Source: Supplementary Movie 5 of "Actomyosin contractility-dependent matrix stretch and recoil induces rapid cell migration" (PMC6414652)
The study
The authors electrospin suspended 3D networks of dextran methacrylate fibres, coupled to the adhesive peptide cRGD and not cleavable by cell proteases. They vary fibre alignment and stiffness independently and film how single mesenchymal cells migrate and interact with the fibres.

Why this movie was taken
To look more closely at the cell's actin and the surrounding fibres during migration. An NIH3T3 mouse fibroblast stably expressing Lifeact-GFP (F-actin reporter, shown magenta) is in an aligned matrix of intermediate stiffness (about 6.2 kPa); no drug treatment is mentioned. Rhodamine-labelled fibres are cyan. The yellow dot and line are an overlay added by the authors, tracking one Lifeact-GFP spot over time. Single panel, confocal fluorescence time-lapse, 32x. There are 4 frames; the printed clock runs from 00:00 to 00:15, but its units and the frame interval are not stated. Scale bar 50 µm.

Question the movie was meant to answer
How do the cell's actin, including at the cell's ends, and the surrounding fibres change in shape and position as the cell migrates?

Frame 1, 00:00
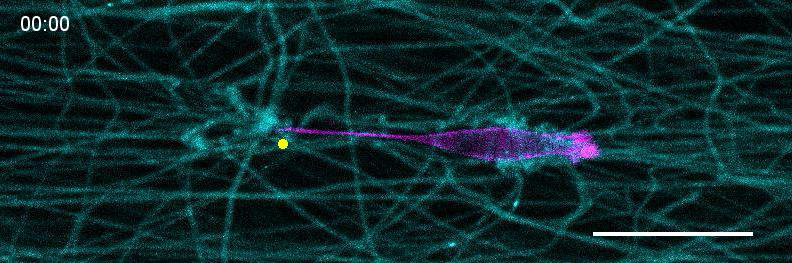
This NIH3T3 fibroblast is stretched along the aligned fibres as a polarised cell about 100 µm long, probably held at both ends and under tension. Its integrins can bind the cRGD on the fibres, and in such cells actin polymerisation pushes the front out while myosin II contracts the filaments linked to adhesions, pulling on the matrix. Because proteases cannot cut these fibres, the cell has to advance by gripping, bending or sliding between them, and its rear must eventually let go. The movie tests how actin at the two ends and the nearby fibres move together as this happens.

Lifeact marks the densest F-actin at the blunt end of the cell body, the likely leading edge, while the opposite end narrows into a tail roughly 45 µm long, typical of a rear that is still anchored as the body moves on. The tail tip, beside the tracking dot, ends at a dense tangle of fibres, and more fibres are bunched along the body. The cell has probably gathered these by earlier pulling, though local irregularities from spinning could contribute. Ahead of the front, several fibres run along the cell's axis, offering tracks for adhesion. A single frame cannot show direction or force; if the tail is loaded, its release should make it recoil and let the fibres relax.

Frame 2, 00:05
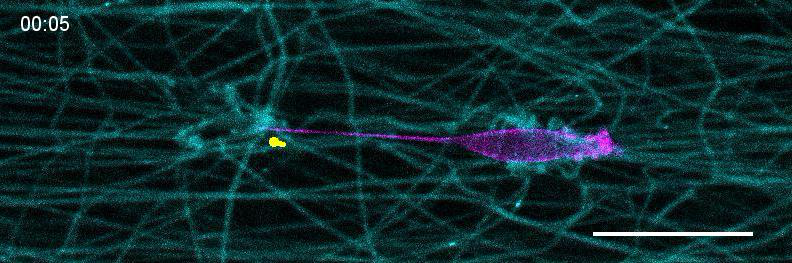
The fibroblast is moving its body toward the actin-rich end while its rear still holds the matrix, which supports that blunt end as the front. The front gains about 5 µm and the back of the body shifts nearly twice as far, probably because contraction behind a gripping front draws the body forward. Fibres beside the body and tail ride forward 2–3 µm with it, while those just ahead of the front are drawn back 1–2 µm toward the cell, so the cell is still pulling the matrix inward.

The tail lengthens from about 45 to 58 µm and its Lifeact signal per unit length falls by roughly 40%, more than stretching alone would dilute it; some actin may be leaving, though a small focus change could add to this. At the rear the matrix moves the other way: the tangle and fibres tens of micrometres behind it ease back 1–2 µm, and the tail tip slips back about 3–4 µm. Had the body simply tugged harder on a fixed tail, the tangle should have been drawn forward. More likely a small part of the rear load has already been lost, perhaps as a few links slip, while most of the grip holds. Such relaxation can therefore begin before detachment.

Beside the neck behind the front, a fibre has buckled into a small loop, consistent with local contraction gathering slack.

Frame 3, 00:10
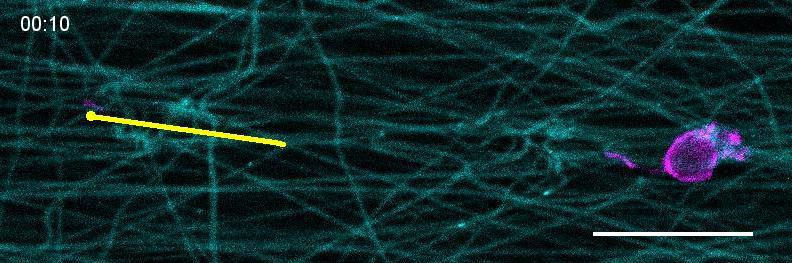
The fibroblast's rear gives way and the tension stored between cell and matrix is released, throwing the two apart. A small Lifeact-positive remnant lies beyond the recoiled rear tangle, tracked nearly 60 µm backward, while a short, kinked tail stays with the body. This suggests the tail tore rather than unbinding cleanly, as in the study's companion paxillin-GFP movie, where a severed piece of tail keeps its paxillin plaque and recoils with the matrix. Remnant and kinked tail together span under 30 µm, half the earlier 58 µm, so the pieces probably shortened once unloaded, although dim or out-of-focus stretches could be missing. The tangle springs back about 25 µm, showing that much of its deformation was elastic and that nearly all the rear load had still been held until this break.

The body jumps roughly 50 µm forward, more than the front's 40 µm, so the cell shortens and rounds. Lifeact now outlines a cortical rim, probably as actomyosin contracts without resistance from the rear. The matrix ahead springs forward too: a fibre that crossed in front of the cell moves about 10–25 µm, most near the cell's axis. The front had been pulling these fibres back, and with fibres still clasping it they probably slung the cell forward, because the front advanced only about 5 µm in the previous interval. Fibres bunched along the body shift forward about 10–13 µm, so the cell leaves them behind, still crumpled.

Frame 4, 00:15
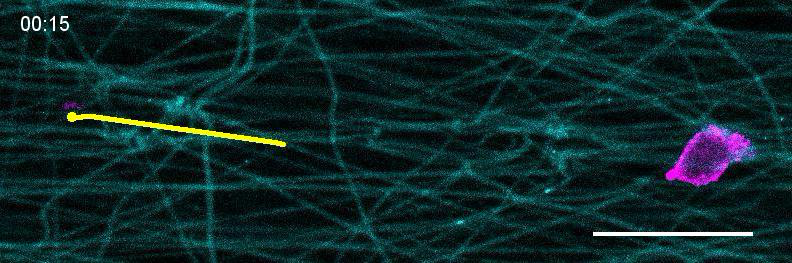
The fibroblast takes up its slack tail and begins to reshape after the recoil. The kinked tail, about 20 µm long, shortens to an intense Lifeact knob at the rear of the body, probably as cortical actomyosin contracts and the membrane is reabsorbed, though part could have moved out of focus. Lifeact also becomes denser across the compacted cell, by roughly 30%, so actin may be assembling or concentrating in the cortex, or the cell may sit better in focus. The round body becomes angular, drawn out between this knob and the fibre-bound front, where separate actin lobes merge into a broader mass. The front keeps its grip, but nearby fibres are not drawn back toward it, so new traction has not yet appeared and a long polarised shape has not returned. The front gains only about 2 µm, so the previous leap was a brief release of stored tension rather than a new migration speed.

The rear tangle moves back only about 2 µm now, so most of its elastic recoil is over. The Lifeact remnant drifts about 6 µm farther back and fibres around it creep by roughly 2–5 µm, so it is probably still tethered to slowly relaxing matrix. Its Lifeact signal does not fade, so its actin persists without the cell body for at least this interval. Fibres behind the cell remain bunched, suggesting that entanglement or fibre-to-fibre sticking preserves some deformation without the cell's pull.

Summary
The fibroblast moves by storing tension between its two ends and then releasing it. Integrins binding cRGD probably couple contractile actomyosin to fibres that proteases cannot cut, so both cell and matrix can act as springs. At 00:00 the cell is polarised along the fibres, with dense F-actin at the front, a thin tail behind and a fibre tangle at the tail tip. By 00:05 the front gains about 5 µm and the body nearly twice that, while fibres just ahead are drawn back toward the cell. The tail lengthens and loses Lifeact signal; its tip slips back a few micrometres and the tangle eases back 1–2 µm. Between 00:05 and 00:10 the rear fails. The tangle recoils about 25 µm, a Lifeact-positive remnant appears nearly 60 µm behind the old tip, fibres ahead of the front spring forward about 10–25 µm, and the body leaps about 50 µm forward, shortens and rounds. By 00:15 the front gains only about 2 µm, the kinked tail has become an actin-rich knob and the body turns angular. Recoil is mostly over, but repolarisation is incomplete.

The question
The movie answers partly. The frames at 00:00 and 00:05 show front-enriched actin, a stretched tail bound to displaced fibres, and fibres ahead drawn inward. The frame at 00:10 clearly shows opposite recoil: rear fibres spring back, fibres ahead spring forward, the body rounds with a bright cortical rim, and a remnant is left behind. Fibres bunched along the body shift forward about 10–13 µm but stay crumpled as the cell leaves them. At 00:15 frontal actin consolidates and the tail shortens, while most fibres move by only a micrometre or two. The rupture itself falls between 00:05 and 00:10, so its site, speed and order are unseen. Force, adhesion and contractility are not measured, and this is one cell; slingshot-like propulsion is the best-supported reading, not proof. The companion drug movie fits a myosin role, since the authors draw migration tracks in the control and calyculin A sections but none under blebbistatin.

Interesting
The remnant recoils more than twice as far as the tangle and then keeps its Lifeact signal while fibres around it creep back. It may have been bound to a separate, more stretched fibre, or have slid along one. Confidence is moderate, since the tracked spot's identity is assumed across a large jump. The companion paxillin-GFP movie shows that a severed tail can carry its adhesion plaque away; faster imaging with membrane, paxillin and Lifeact in one cell would show whether that happened here and where the tail tore.

Fibres stay bunched behind the departed cell, so some deformation outlasts its pull. Persistence is clear over one interval; entanglement or fibre sticking is a guess. Longer imaging, detergent lysis of the cell and bead tracking could separate slow recovery from permanent remodelling, and following later cells would test whether it guides them.

After losing rear tension the cell rounds and its actin marks the cortex, then a rear knob. This could be a contractile response or passive shape recovery with crowded actin. Confidence is low. Laser-cutting the tail with and without blebbistatin, while imaging myosin and membrane, would distinguish them.

